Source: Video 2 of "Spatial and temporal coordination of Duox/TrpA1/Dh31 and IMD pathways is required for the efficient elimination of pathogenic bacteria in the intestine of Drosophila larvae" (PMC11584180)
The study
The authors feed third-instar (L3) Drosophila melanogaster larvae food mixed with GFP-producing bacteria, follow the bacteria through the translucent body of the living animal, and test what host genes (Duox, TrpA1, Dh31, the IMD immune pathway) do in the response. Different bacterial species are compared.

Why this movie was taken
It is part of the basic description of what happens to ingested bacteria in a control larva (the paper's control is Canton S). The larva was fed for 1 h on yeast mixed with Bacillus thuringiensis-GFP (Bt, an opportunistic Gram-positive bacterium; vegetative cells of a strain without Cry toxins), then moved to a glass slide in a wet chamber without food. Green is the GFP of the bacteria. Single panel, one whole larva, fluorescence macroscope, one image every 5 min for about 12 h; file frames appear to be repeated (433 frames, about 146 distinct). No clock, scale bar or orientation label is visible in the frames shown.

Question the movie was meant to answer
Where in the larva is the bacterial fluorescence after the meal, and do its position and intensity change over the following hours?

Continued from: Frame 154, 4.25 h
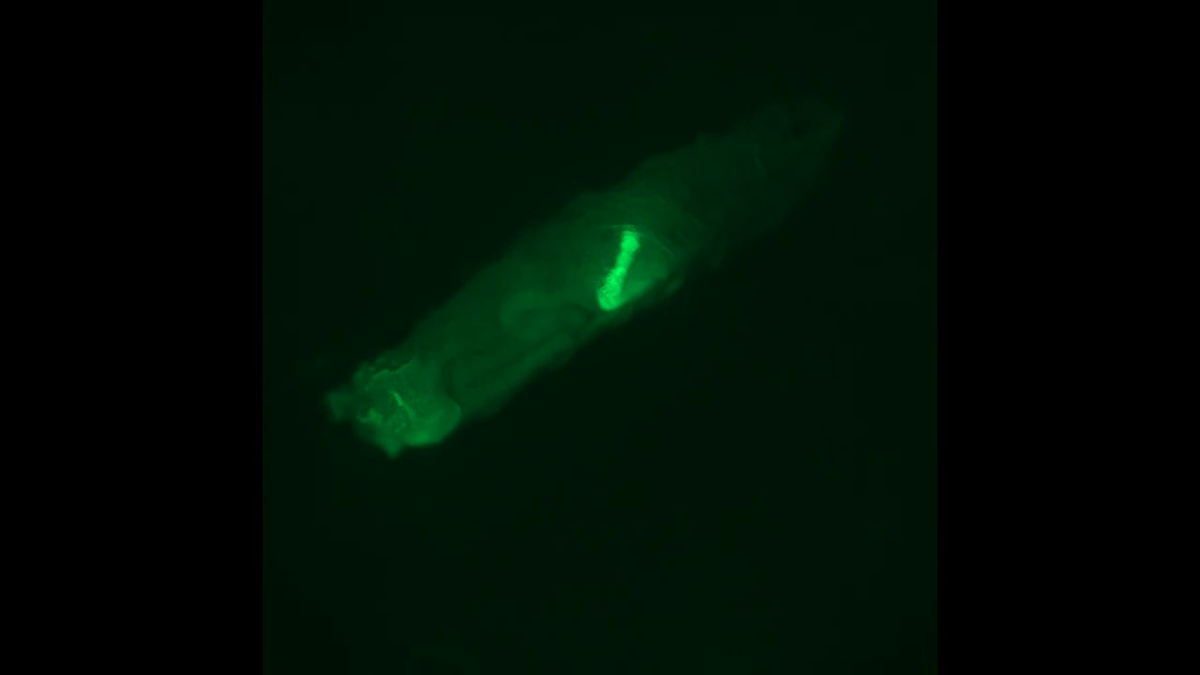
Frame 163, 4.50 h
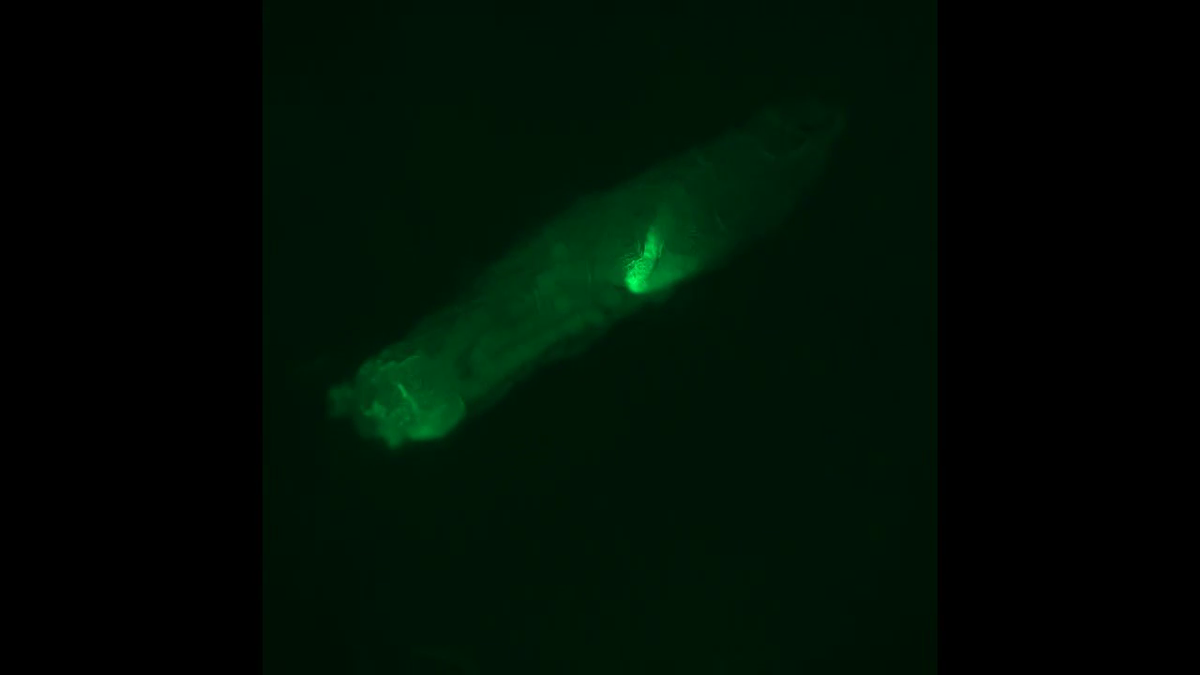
The Bt-GFP column goes on losing fluorescence while the gut still holds it around the sharp bend. By 4.50 h it keeps between a half and three quarters of its earlier signal, depending on whether only the bright column or all the anterior glow is counted. Neither the loops behind nor the tail brighten in exchange, so destruction of bacteria or of GFP in place is more likely than onward passage.

The loss is clearest headward. The column curves at 4.33 h, narrows to a beaded taper by 4.42 h, and at 4.50 h has a short, bright rear part continuing headward as a faint, wider extension. Muscle squeezing or a tilt of that part deeper into the body could add to this appearance, and the fine speckles around the column are probably cuticle relief lit by the GFP.

The bend itself moves headward while the tail end stays almost fixed, so the viscera are again sliding. The oval loop loses its hook shape and gives way to weak, rounded patches without gaining strong GFP, which suggests repositioned gut or other tissue. The weak limb remains clear, but it does not gain enough GFP to account for what the column loses.

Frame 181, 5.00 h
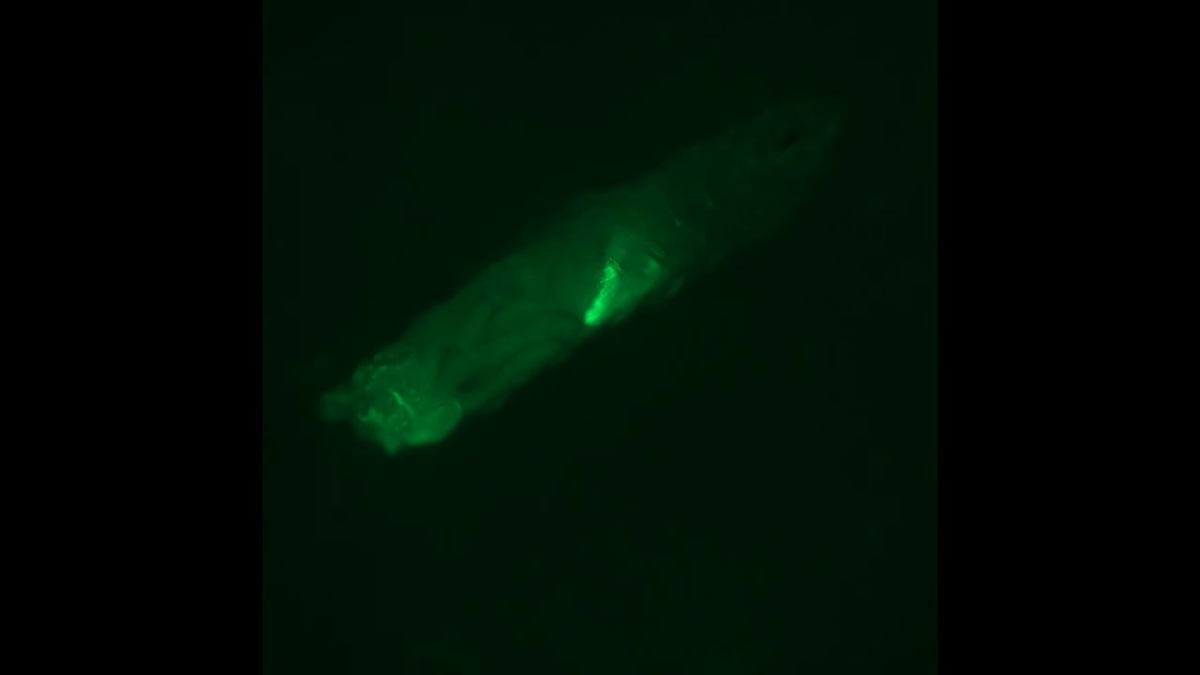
The viscera slide back tailward, carrying the held Bt-GFP with them, and the bacterial signal keeps falling. By 5.00 h only about half of the earlier GFP remains, and the column is dimmer than it was with the bend in the same place earlier, so sliding does not explain the loss. No other part of the gut gains it, which favours killing and GFP breakdown inside the segment over leakage; acid quenching is still possible.

The sharp bend shifts in small steps, mainly by 4.67 h and again by 5.00 h, while both ends of the animal stay nearly fixed. The column and its weak limb travel together, so this reverses the headward slide I described at 4.50 h and is not transit along the lumen. The loops behind become clearer as long parallel tubes without gaining strong GFP.

The headward part changes shape on top of this decline: the column is more continuous by 4.75 h, then shortens to a bright rod with a faint, wide extension by 5.00 h. Repeated muscle squeezing could shuttle contents locally, though tilting would look similar. A small patch brightens at the limb's headward end from 4.75 h. Bacteria collecting there are possible, but neighbouring dark creases make a cuticle fold equally plausible.

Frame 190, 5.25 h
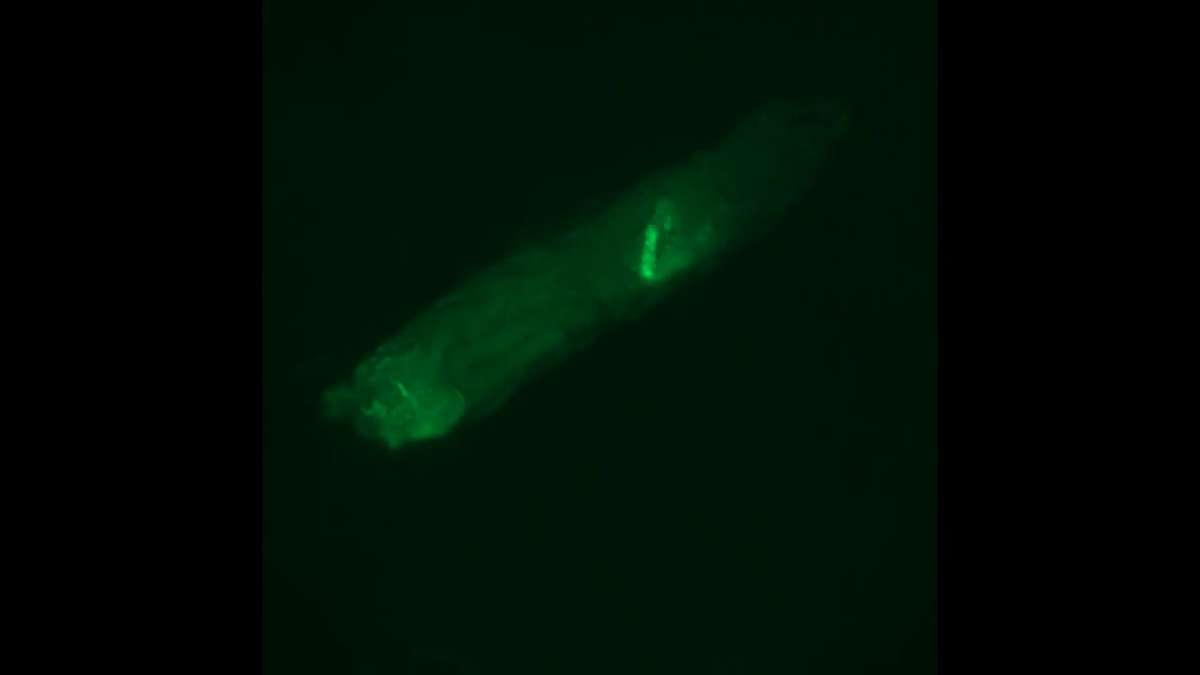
The gut swings the fading Bt-GFP mass headward and squeezes it into a short, segmented rod, still without passing a bolus onward. The sharp bend moves slightly headward by 5.08 h, the column looks curved and foreshortened at 5.17 h, and by 5.25 h it straightens and lies clearly farther headward. Both ends of the animal barely move while the body narrows behind the mass, so body-wall contraction has probably pushed the viscera headward again.

The rod's regular lumps now appear without obvious creases crossing them, which makes pinching by circular visceral muscle more plausible than cuticle folds here. The faint, wide extension becomes a compact, rounded cap containing a few bright specks. As at 3.67 h, this could be dilute contents in a partly pinched-off segment, or tube tilted deeper.

The patch near the weak limb's headward end persists to 5.17 h as posture changes, favouring gut contents over a fold, but only a faint glow remains there by 5.25 h. The bright column now keeps only about a third of its earlier signal. What survives is concentrated near the bend, so a substantial part of the bacteria has probably already been destroyed or has lost its GFP.

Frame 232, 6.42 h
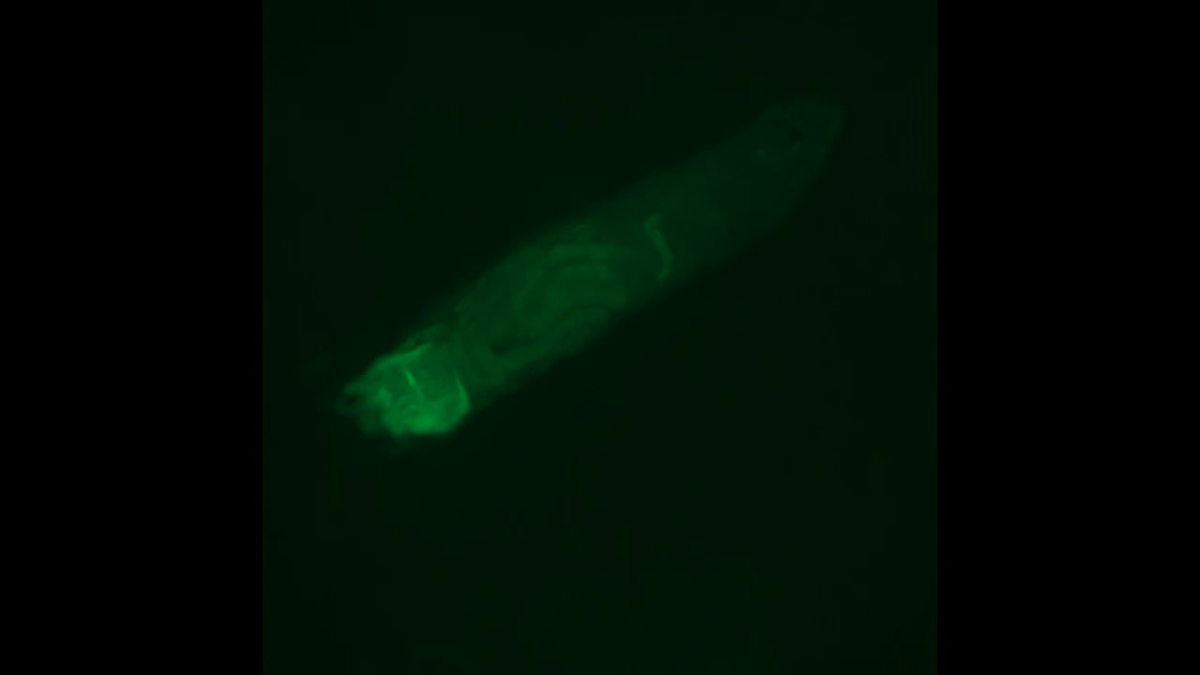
The larva completes the loss of its held Bt-GFP, ending a decline that began near 3.8 h. After the mass slides tailward by 5.44 h, its headward part goes first: the rod is thinner and grainy at 5.64 h, a stub at the bend by 5.83 h and a speck by 6.03 h. The viscera keep sliding during this, but the mass is dimmer at 5.83 h than at 5.42 h with the bend in the same place, so posture does not explain the fading.

The weak limb and a small patch at its headward end outlast the rod, glow until about 6.08 h and are gone by 6.17 h. The loops, tail and head region gain nothing, and no bright material appears outside the body. A gradual fade over more than two hours also fits rapid expulsion poorly. Destruction in place, by lysis and GFP breakdown, is therefore favoured. IMD-driven antimicrobial peptides, which must first be made and secreted, are candidates; acid quenching remains possible.

From 6.08 h, as posture changes, a faint curved tube ending in a small speck lies where the column was. It is probably the emptied segment, with residual GFP or autofluorescence.

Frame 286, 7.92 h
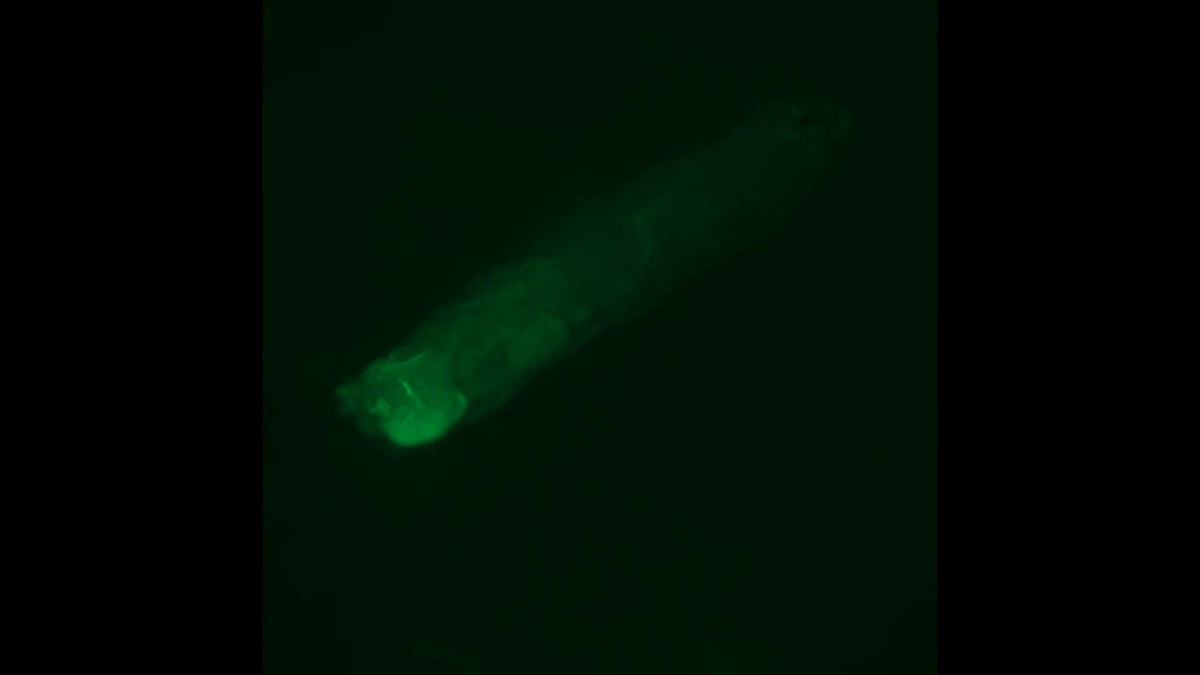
The larva stays cleared of the Bt-GFP mass for another 1.5 h, with no sign of regrowth. The segment that held it shows only the faint curved tube, which weakens by 6.92 h, is hard to find at 7.17 h and is back from 7.25 h. This in-and-out visibility probably reflects tube position, so the remnant could be residual GFP or autofluorescent gut. Lasting loss fits killing and reporter breakdown. Reversible acid quenching looks less likely, because no bright signal returns, but it is not excluded if the contents stayed acidic.

The animal is still alive and its gut mobile: the posterior loops change from parallel curves to broken, rounded patches by 7.42 h and lie farther tailward at 7.92 h, without gaining strong GFP. The tail glow becomes smoother and more bulging from 7.17 h, while its bright crease persists. Its total brightness does not rise after the bacterial GFP has vanished, so it is probably not GFP released from the mass and carried back; autofluorescent cuticle or older hindgut contents fit better. No bolus is seen arriving or leaving.

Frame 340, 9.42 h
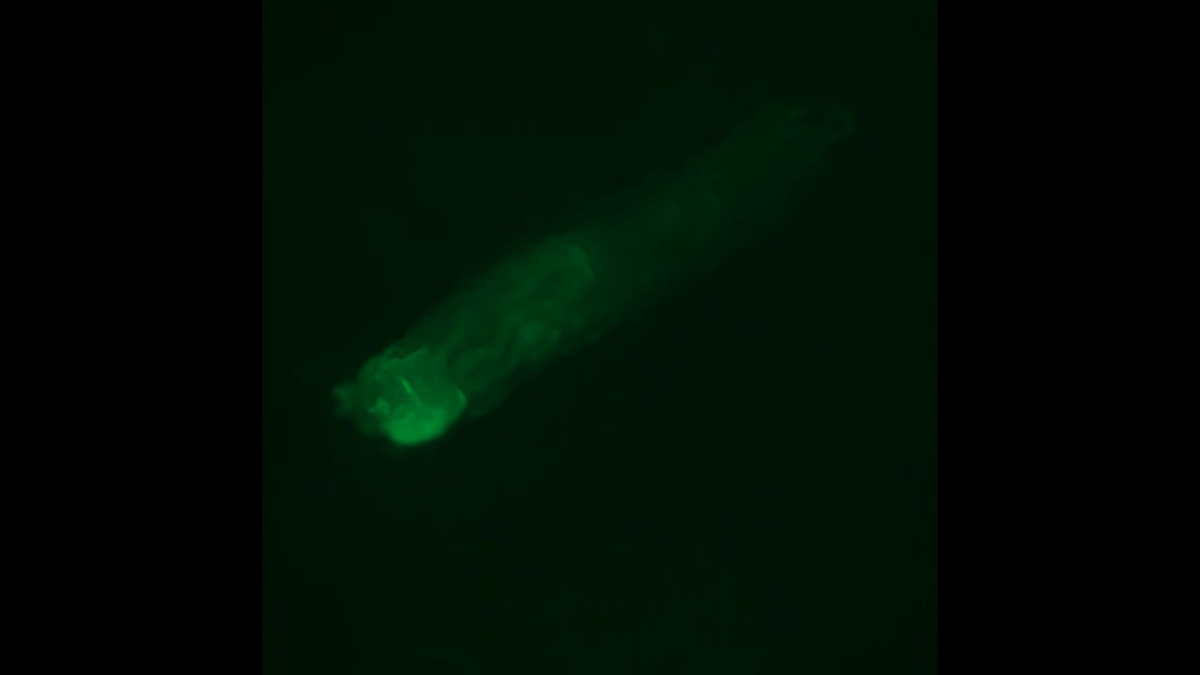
The larva keeps the midgut clear of the Bt-GFP mass for another 1.5 h, now more than three hours after it disappeared, while the gut goes on moving. The curved remnant in the anterior half fades by 8.17 h, shows again as a thin streak at about 8.50-8.58 h, and afterwards is only barely traceable in the diffuse glow. Such comings and goings at one place suggest the same nearly empty tube turning in and out of view. If some bacteria survived, they are too few, growing too slowly or making too little GFP to detect; dormant spores would also be missed.

The posterior loops rearrange from blurred ovals into crowded folds by 8.67 h, then keep a similar folded layout, with small shifts, to 9.42 h. Their clearer walls probably reflect muscle activity and repositioning near the body surface, since no bright bolus enters them.

The tail glow stays nearly unchanged, so failing illumination does not explain the dark midgut. Its fixed shape beside moving loops favours autofluorescent tissue or cuticle, or retained hindgut contents, over ongoing passage. Killing in place remains the best reading, but expulsion is not excluded.

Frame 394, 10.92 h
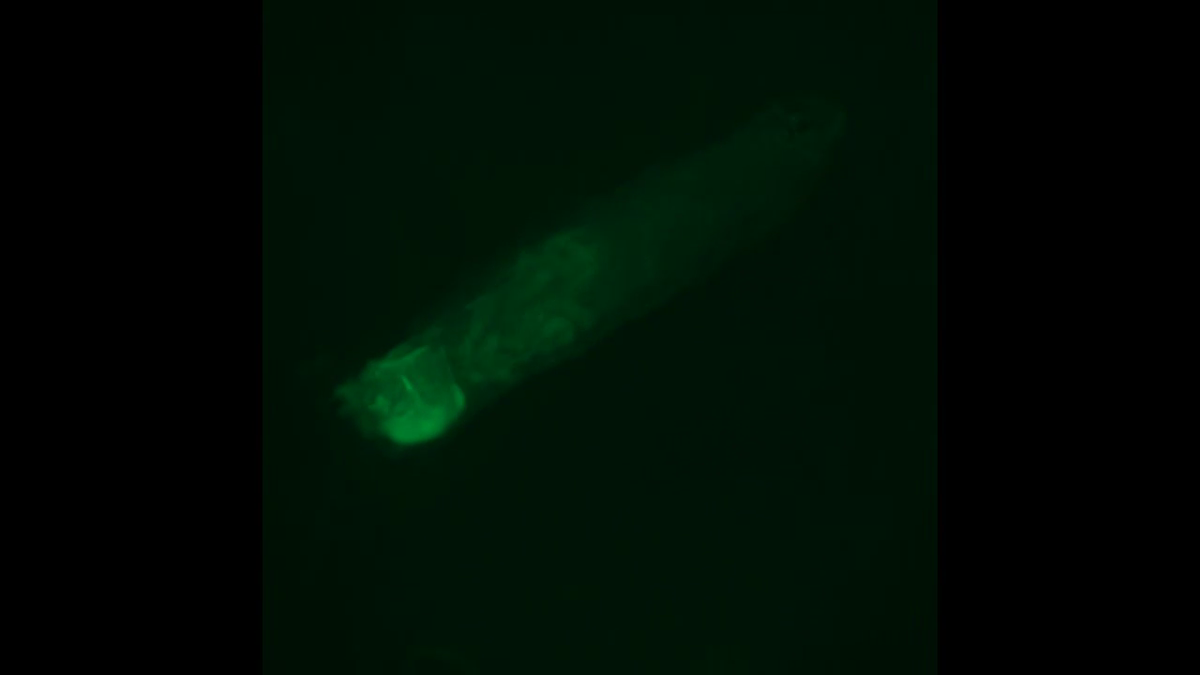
The larva still shows no return of the Bt-GFP mass by 10.92 h, about five hours after it disappeared. The anterior half keeps only diffuse glow. Any vegetative survivors multiplying freely with GFP switched on would probably have become visible by now, so the long absence favours lasting clearance over a brief dimming. Spores, non-fluorescent cells or a few survivors would still escape notice.

The gut is still moving. The headward end of the posterior loops curls around a small dark centre, clear at 9.92 and 10.42 h and indistinct at 10.92 h, while the folds behind it keep rearranging. Visceral muscle and body-wall contraction probably both contribute. The loops shift but gain no strong GFP, so this is movement without visible transport of bacteria. A faint streak ahead of them at about 10.08-10.58 h is nearly lost by 10.67 h. It lies where the curved remnant was seen earlier and does not brighten steadily, so it is probably that tube coming back into view and not regrowth.

The tail glow keeps its brightness and its crease, and its headward border sharpens at 9.92 and 10.92 h. That edge suits a body-wall fold better than a moving bolus, though retained hindgut contents remain possible.

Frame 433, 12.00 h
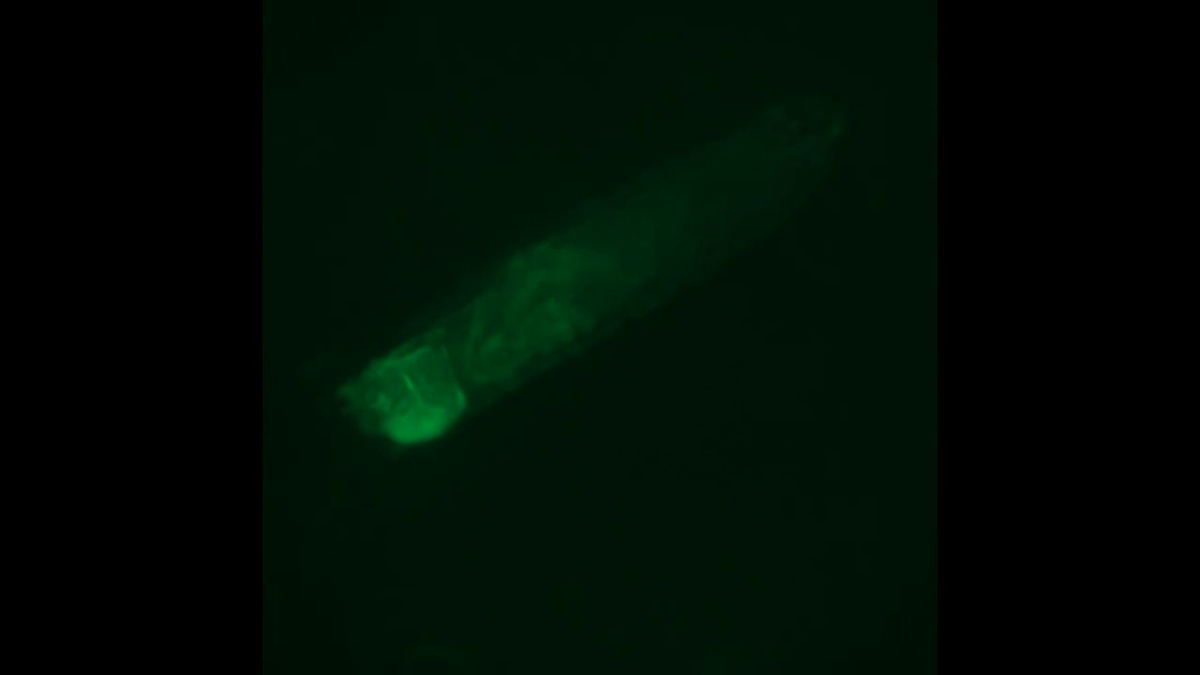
The larva ends the 12 h still free of the Bt-GFP mass, about six hours after it faded, while its movements wind down. The posterior loops form rounded, coiled outlines around 11.44 h, and by 12.00 h straighter tubes show nearer the tail. The blunt headward border softens into diffuse glow, probably because a loop has turned or sunk deeper, since no bright contents pass into the anterior half. These shifts become smaller through the hour, and head and tail are almost still by the end, so the larva may be resting or weakening after 12 h without food. A faint trace of the earlier remnant tube shows at about 11.00-11.50 h without brightening.

The tail glow and its crease stay fixed, which again favours cuticle or retained contents over ongoing passage.

Overall, the movie shows nearly four hours of anterior retention at almost full signal, a gradual loss of GFP from about 3.8 to 6.1 h without a visible outgoing bolus, and no rebound. Holding bacteria until they are killed, probably by antimicrobial peptides, fits best. This one larva cannot show whether Duox, TrpA1, Dh31 or IMD is required, nor exclude limited expulsion between frames or surviving spores.

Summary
The larval midgut combines muscle-driven transport with chemical and immune attack in its lumen. In this larva, Bt-GFP stayed in one bent stretch of probable anterior midgut, at nearly full signal until about 3.8 h. The gut was not still: the viscera slid back and forth inside the body wall, and the retained column repeatedly looked beaded. It split and rejoined at 3.67–3.75 h, probably because visceral muscle squeezed its contents locally. From about 3.8 h the column dimmed steadily. It had lost roughly a quarter of its signal by 4.25 h, about half by 5 h and all of its bright part by about 6.1 h, fading last near the bend. No comparable signal appeared farther along or outside the body, and no bright mass returned by 12 h, although the posterior loops kept moving until motion waned in the last hour. Retention followed by lysis and GFP breakdown fits best. In other work, luminal oxidants act through TRPA1 and DH31 to contract visceral muscle in adult flies (PMC6138423), and DH31 cells sit at a narrow, valve-like U-bend between the larval anterior and acidic midgut (PMC2933646); the bend here may be that junction. This movie shows none of these molecules acting.

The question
The movie answers the descriptive question clearly for the main bacterial mass in this one larva. After the meal, GFP lies mainly in the probable anterior midgut and stays there, with only local shifts and shape changes, until it fades. Its intensity holds roughly steady to about 3.8 h, then falls over a little more than two hours; the loss remains when moments with the gut in the same position are compared, and the tail and loops do not brighten in exchange. A faint curved remnant is left at 6.42 h, comes in and out of view for hours, and never brightens. The cause of the loss is only partly answered: killing in place is likely, but acid quenching, limited expulsion between frames and surviving spores remain possible. Two other larvae of the study help. With Bt-GFP and red dextran fed together, GFP vanished by about 1.3 h while dextran stayed bright and then collected in posterior loops, so the reporter was lost without loss of the accompanying contents. A Rel mutant larva kept its bacterial signal, which later spread through the body, consistent with a need for IMD. Segment identity is inferred from body shape.

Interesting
1. The retained column splits, rejoins and looks beaded. The gut may mix trapped bacteria with secretions, helping expose them to oxidants or peptides. I am moderately sure that contents move, less sure of the cause, because posture and cuticle folds interfere. Faster imaging with labelled visceral muscle and inert fluorescent beads would test this.

2. GFP is lost gradually after almost four hours of near-constant signal, with the headward part of the column going first and a speck at the bend last. The delay would suit a response that must build up, such as peptide synthesis, and killing may start near the proventriculus. I am fairly sure of the sequence, not its cause. Viability staining, timed plating with heat treatment to count spores, an acid-stable reporter and IMD mutants would help.

3. The tail glow appears at about 1 h, steps up by about 2.2 h and then stays level, even while the anterior mass loses its GFP. It is therefore probably not a product of that loss. It could be bacteria that passed before the block, or autofluorescent cuticle exposed by turning; its fixed crease favours cuticle. Unfed or non-fluorescent-Bt larvae and dissected hindguts would distinguish these.

